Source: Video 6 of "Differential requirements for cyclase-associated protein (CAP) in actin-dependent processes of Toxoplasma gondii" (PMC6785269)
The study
The authors delete CAP, a predicted regulator of actin, from the parasite Toxoplasma gondii, and test what this does to actin-dependent processes, including the exchange of material between parasites that share one vacuole inside a host cell.

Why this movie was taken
It is a FRAP (fluorescence recovery after photobleaching) experiment on one vacuole of living ∆CAP tachyzoites (RH strain) in human foreskin fibroblasts, about 20 h after the parasites were added, at 37°C. The parasites express mCherry, used as a reporter protein that can pass between parasites; it is shown in grey, and the host cell is not labelled. For these experiments the authors chose vacuoles with eight parasites. Single confocal view, one image per second for about 2 min; the printed clock reads minutes:seconds. Three images are taken before one parasite is bleached with a 561 nm laser at 3 s. Scale bar 5 µm. A companion movie shows the same test in parasites with CAP restored.

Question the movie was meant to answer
After one parasite is bleached, how does the fluorescence of that parasite, and of each other parasite in the vacuole, behave over the next two minutes?

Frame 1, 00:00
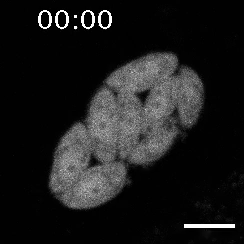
A small family of *Toxoplasma* tachyzoites shares one parasitophorous vacuole inside an unlabelled fibroblast. Each tachyzoite divides by endodyogeny, building two daughters inside the mother, so three rounds from a single invader give eight. In normal parasites the siblings stay joined at their basal ends through the residual body, often forming a rosette. Other work shows that parasite actin, formin and myosins help maintain this connection, which lets soluble proteins pass between siblings and probably helps keep their divisions in step. CAP is expected to regulate the supply of actin monomers, so its loss could weaken the link.

Here the parasites are intact and unbleached. About eight plump, closely packed profiles can be made out, lying at varied angles rather than radiating from one centre, although a single optical section could miss part of the arrangement. mCherry fills each body at similar brightness, and dark pockets of vacuole space between them lack it, so the reporter is held inside the parasites. Equal brightness does not prove exchange, since clonal siblings expressing the same gene would also match. Bleaching one parasite separates these possibilities: if cytoplasm is continuous, it should regain mCherry while connected siblings lose some; if it is sealed, it should stay dark.

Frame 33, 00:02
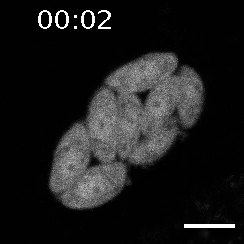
The vacuole is at steady state: over these two seconds no parasite moves, changes shape or clearly gains or loses mCherry, and the small brightness differences are no larger than the frame-to-frame grain. Such stillness is expected of replicating tachyzoites, which normally keep their actin-myosin gliding motor quiet until they leave the host cell, so it says nothing about the loss of CAP.

Steady mCherry also cannot tell us whether the siblings are connected. If they share cytoplasm, reporter molecules could be passing both ways in equal numbers with no net change; if they are sealed, nothing passes, and the picture is the same. The interval does show that scanning alone causes no obvious fading over three images and that the parasites hold their positions. A sudden, strong loss confined to one parasite after 3 s can therefore be attributed to the bleach, with its siblings as the reference.

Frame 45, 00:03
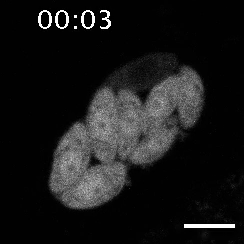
The bleach has destroyed most of the mCherry fluorescence in one tachyzoite at the vacuole's edge, leaving about a fifth to a quarter and setting up a steep gradient between it and its siblings. The protein is probably still there, with its chromophore inactivated, and the parasite keeps its outline and position, so it has not burst or shrunk. Its mid-body is now the darkest part, although before the bleach it was the brightest, around a small dark spot. This zone is probably the nucleus, with its nucleolus: cytosol can already mix during the bleach, whereas nuclear mCherry has to be renewed through nuclear pores.

The siblings, including those pressed against it, stay about as bright as before, with sharp borders, so the bleach was well confined and touching alone does not spread the loss. One second is too short to call the cell sealed, because exchange through a narrow neck would be slower. Substantial recovery within two minutes would have to come from siblings: new mCherry takes many minutes to mature, and in other work a wholly bleached vacuole regained no GFP in over two minutes (PMC6372287).

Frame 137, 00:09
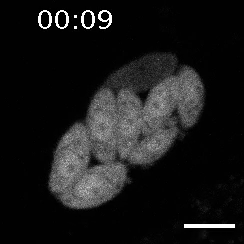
The bleached tachyzoite is regaining mCherry from outside, and one sibling is already paying for it. Over these six seconds its fluorescence rises from about a fifth to a third of its starting level. The ends brighten as well as the middle, which mixing within one body could not do. The mid-body stays darkest but is catching up, as expected if mCherry reaches the cytosol first and then crosses nuclear pores into the nucleus.

Too little time has passed for new mCherry to mature. The sibling whose tip meets one end of the bleached parasite has lost about 7%, a loss too small to catch by eye, while the others stay within about 3% of their starting levels. In that sibling both ends fade ahead of the nuclear zone, again as if cytosol is drained first. A gain and a loss together point to a cytoplasmic link between these two, too narrow to be seen here. No bright front enters from a touching neighbour, and the borders stay sharp, so contact itself is not leaking protein. Partial return of reversibly darkened mCherry may add to the early rise.

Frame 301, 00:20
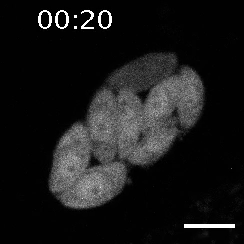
The bleached tachyzoite keeps gaining mCherry at its neighbour's expense. It climbs from about a third to 45% of its starting level over these eleven seconds, while the sibling meeting its end falls to about 84%. The remaining siblings, including others that touch the bleached parasite, stay within about 3% of where they began, so scanning loss cannot explain the fall. Return of reversibly darkened mCherry would not dim a neighbour, so supply from this donor is now the stronger explanation.

The nucleus of the bleached parasite has caught up with its cytosol, so the dark middle has filled in, although before the bleach the nuclear zone was nearly a fifth brighter than the rest. Nuclear entry therefore takes some seconds to tens of seconds.

With the cytosol nearly uniform, passage between the two parasites rather than diffusion within either probably limits recovery, as expected for a narrow neck. No clear inward gradient marks where that neck might be, since both ends of the bleached parasite rise together.

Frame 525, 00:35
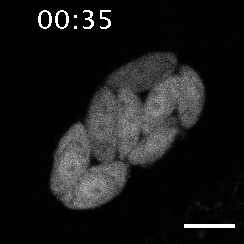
The bleached tachyzoite and its donor keep moving toward each other, and the donor's loss is now plain to the eye. Over these fifteen seconds the bleached parasite rises from about 45% to 54% of its starting mCherry. The donor, the outer of the two siblings lying side by side beneath it, falls from about 84% to 77%. Its side-by-side neighbour and the pair at the far end of the vacuole stay much brighter. Scanning or a general focus change should have dimmed them all. The vacuole's total fluorescence hardly changes while these two parasites shift in opposite directions, so mCherry is being redistributed rather than regenerated, through a shared cytoplasmic link.

The donor fades throughout its body, as expected if diffusion within it outpaces passage through a narrow neck. The neck itself is not visible, and contact does not prove where it lies. Bleached molecules would be crossing the other way. The other siblings show no clear loss, so this connection seems restricted. If only these two share cytoplasm, they should converge at an intermediate brightness.

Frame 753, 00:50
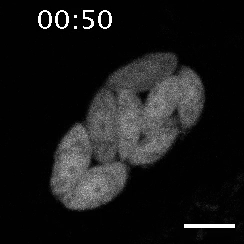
The bleached tachyzoite and its donor continue to converge, more slowly. The donor loses about four points of its starting mCherry over these fifteen seconds and the bleached parasite gains about as much, too small a step to judge easily by eye. The gap between them shrinks from about 22 to 14 points. Slowing is expected if the two share a closed pool, because net flow falls as their concentrations approach each other, and the matched gain and loss fit direct exchange. A narrow neck probably still limits it.

The donor's far end is dimmer than its middle, with a fairly abrupt boundary. Its opposite end is almost as dim, the same contrast was present before the bleach, and the brighter middle holds a small dark spot. The step is therefore probably mostly the edge of a nucleus, where mCherry is somewhat concentrated, with the nucleolus inside. A thin dark band beside this edge may be an organelle that excludes the reporter. Neither shows which end is apical.

The donor's side-by-side neighbour and the far pair remain clearly brighter. Contact still does not drain them, supporting a restricted connection rather than one pool shared by all eight.

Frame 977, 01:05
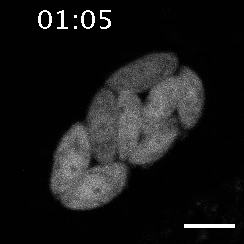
The bleached tachyzoite and its donor are still drawing together. Over these fifteen seconds the donor falls from about 73% to 70% of its starting mCherry and the bleached parasite rises from about 58% to 61%, so the gap narrows from about 14 to 8 points. That fits the prediction for two cells sharing a closed pool: each change is smaller than the last, and they head for an intermediate level while molecules cross both ways. The gap has been closing with a time constant of about half a minute, slow for a small soluble protein and consistent with a narrow or long neck.

The remaining siblings stay clearly brighter, including the donor's side-by-side neighbour. If that neighbour fed the same pool at a similar rate, it should have dimmed too, so this pair seems largely cut off from the rest. They may be sisters from the latest division that kept their link after older ones were lost, but lineage is not visible here.

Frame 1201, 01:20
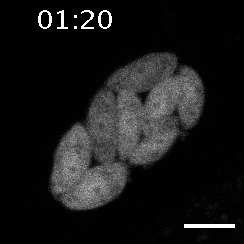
The donor has nearly levelled off, while the bleached tachyzoite is still creeping upward. Over these fifteen seconds the donor changes by less than a point, to about 69% of its starting mCherry, and the bleached parasite gains about two points, to about 63%. The gap is now roughly 5 points. For two cells sharing a closed pool this is the approach to the end point, with molecules probably still crossing both ways but little net flow.

In a strictly closed pair the late gain should match the donor's loss, and here it is slightly larger. A slow leak from other siblings would have this effect, since spread over several donors it would be hidden by scanning loss. A small focus change or late return of darkened mCherry could do the same. A third sibling with a link as open as the donor's would be obvious by now: the others all remain clearly brighter, including the donor's side-by-side neighbour.

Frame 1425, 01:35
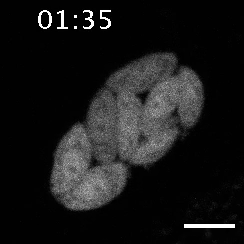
The bleached tachyzoite and its donor are close to balance and hard to tell apart by eye. Over these fifteen seconds the bleached parasite gains about one to two points, reaching about 65% of its starting mCherry, and the donor stays near 69%. Little is left to flow between them.

The six other siblings remain much brighter, at about 94% or more of their starting levels, including those pressed against the pair. Some of their slow fading is probably scanning loss, so at most a weak further supply to the pair could be hidden in it. This vacuole therefore behaves mainly as a connected pair cut off from its siblings on this timescale. Whether the loss of CAP caused that restriction needs comparison with parasites that have CAP restored.

In the far pair, a rounded, brighter mid-body zone surrounds a darker spot, as in the donor and other siblings. This is probably the nucleus and nucleolus, since mCherry is small enough to cross nuclear pores; such unevenness within one body need not reflect exchange.

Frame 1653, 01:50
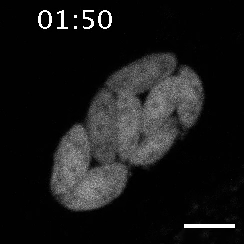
The bleached tachyzoite and its donor are settling into balance. Over these fifteen seconds the bleached parasite gains about one more point and the donor stays level, leaving them only two to three points apart, at about two thirds of their starting mCherry. The other six siblings stay far brighter, including the donor's side-by-side neighbour pressed along its length. A link to a third sibling with similar conductance should have shown itself by now, since this pair moved most of the way to balance in about a minute. Any remaining leak must be much slower, or hidden by scanning loss.

The sibling of the far pair that lies against the donor has faded slightly more than the rest, by about 7% since the start. That could be a weak link, but it is so small that local focus or scanning loss could explain it equally well.

The probable nuclei, each a brighter zone around a dark spot, stay in place in the donor and in the far pair. A spot that blurs in single images returns in others, so the grain and slight focus changes, not nuclear change, account for it.

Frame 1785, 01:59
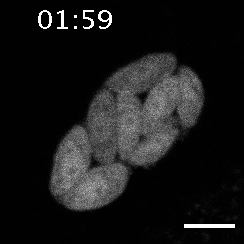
The bleached tachyzoite and its donor finish the recording almost in balance. Over these last nine seconds neither changes by more than about a point. The bleached parasite ends at about 66% of its starting mCherry and the donor at 68%, while the other six siblings keep 93–100%, so recovery stops well short of the brightness of the vacuole as a whole. Since the bleach the vacuole's total has changed by only about 1%, so the recovery is redistribution, most of it from one donor.

In this ∆CAP vacuole, then, one sibling visibly exchanges mCherry with the bleached parasite and the rest appear cut off from that pair. The test is nearly blind to links among those six: they have similar mCherry levels, so exchange between them would cause little net change. They could be sealed, paired or joined more widely, and bleaching one of them would be needed to tell.

In the companion movie with CAP restored, the bleached parasite catches up with its siblings within about 50 s, and every sibling measured loses a share, about 10–15%. That contrast supports a narrower network without CAP, though it compares one vacuole with one vacuole.

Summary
Tachyzoites arise by repeated internal division and can stay joined through the residual body, so soluble proteins can pass between siblings. Here eight ∆CAP parasites begin with similar mCherry levels (00:00–00:02), which says nothing about who is connected. Bleaching at 00:03 leaves one parasite with about a fifth of its fluorescence and its siblings bright. It then brightens throughout, too soon for newly made protein to mature, and its nucleus lags the cytosol until about 00:20. One sibling, touching it near one end, is already losing mCherry by 00:09 and is plainly dimmer by 00:35, which points to exchange through an unseen cytoplasmic link. The gap between the two closes with a time constant of about half a minute and is nearly gone by 01:50, as expected for two cells sharing one pool. The vacuole's total changes by only about 1% after the bleach, so mCherry is redistributed. The other six remain brighter, including those pressed against the pair, so contact alone does not pass mCherry. Parasite positions barely change, so the exchange needs no visible rearrangement.

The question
The bleached parasite recovers partially: 34% of its starting level at 00:09, 45% at 00:20, 58% at 00:50, then ever more slowly to 66% at 01:59. One sibling falls over the same period, to 92%, 84%, 73% and finally 68%. The other six keep 93–100%, no clear loss linked to the recovery. The answer is clear for this vacuole: large exchange is with one sibling only. A slow contribution from others could hide in scanning loss or focus shifts, and the bleached parasite's late creep slightly exceeds the donor's loss. In the companion movie with CAP restored, the bleached parasite matches its siblings within about 50 s, at 88% of its start, and every sibling measured loses about 10–15%. The contrast supports CAP loss restricting exchange, but rests on one vacuole each. How the six connect among themselves is not shown.

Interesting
1. The surviving link joins mainly two parasites. They may be sisters from the last division, with older links lost or never kept open. Other work found parasites connected two by two in early cysts (PMC5477499) and a few leftover connections without the formin FRM3 (PMC6372287). The pairing is fairly certain, the lineage a guess. Film divisions from one parasite to eight, then bleach each in turn.

2. Balance between the two takes about three times longer than recovery with CAP restored (time constants about 29 s and 9 s). A narrower or longer neck may be the cause. Having a single donor may also contribute, since recovery is faster when more parasites are connected (PMC5477499). I am moderately sure the neck limits it. Bleach many pairs, compare reporters of different sizes, and look for the neck by electron microscopy.

3. A mid-body zone, brighter than the rest before the bleach, becomes the darkest part of the bleached parasite and takes tens of seconds to regain its excess, while the donor's ends fade before its middle. This is probably the nucleus exchanging mCherry through its pores more slowly than cytosol mixes. I am fairly confident, though no marker confirms it. Repeat with a nuclear marker, and with a basal marker to show whether the link is basal.

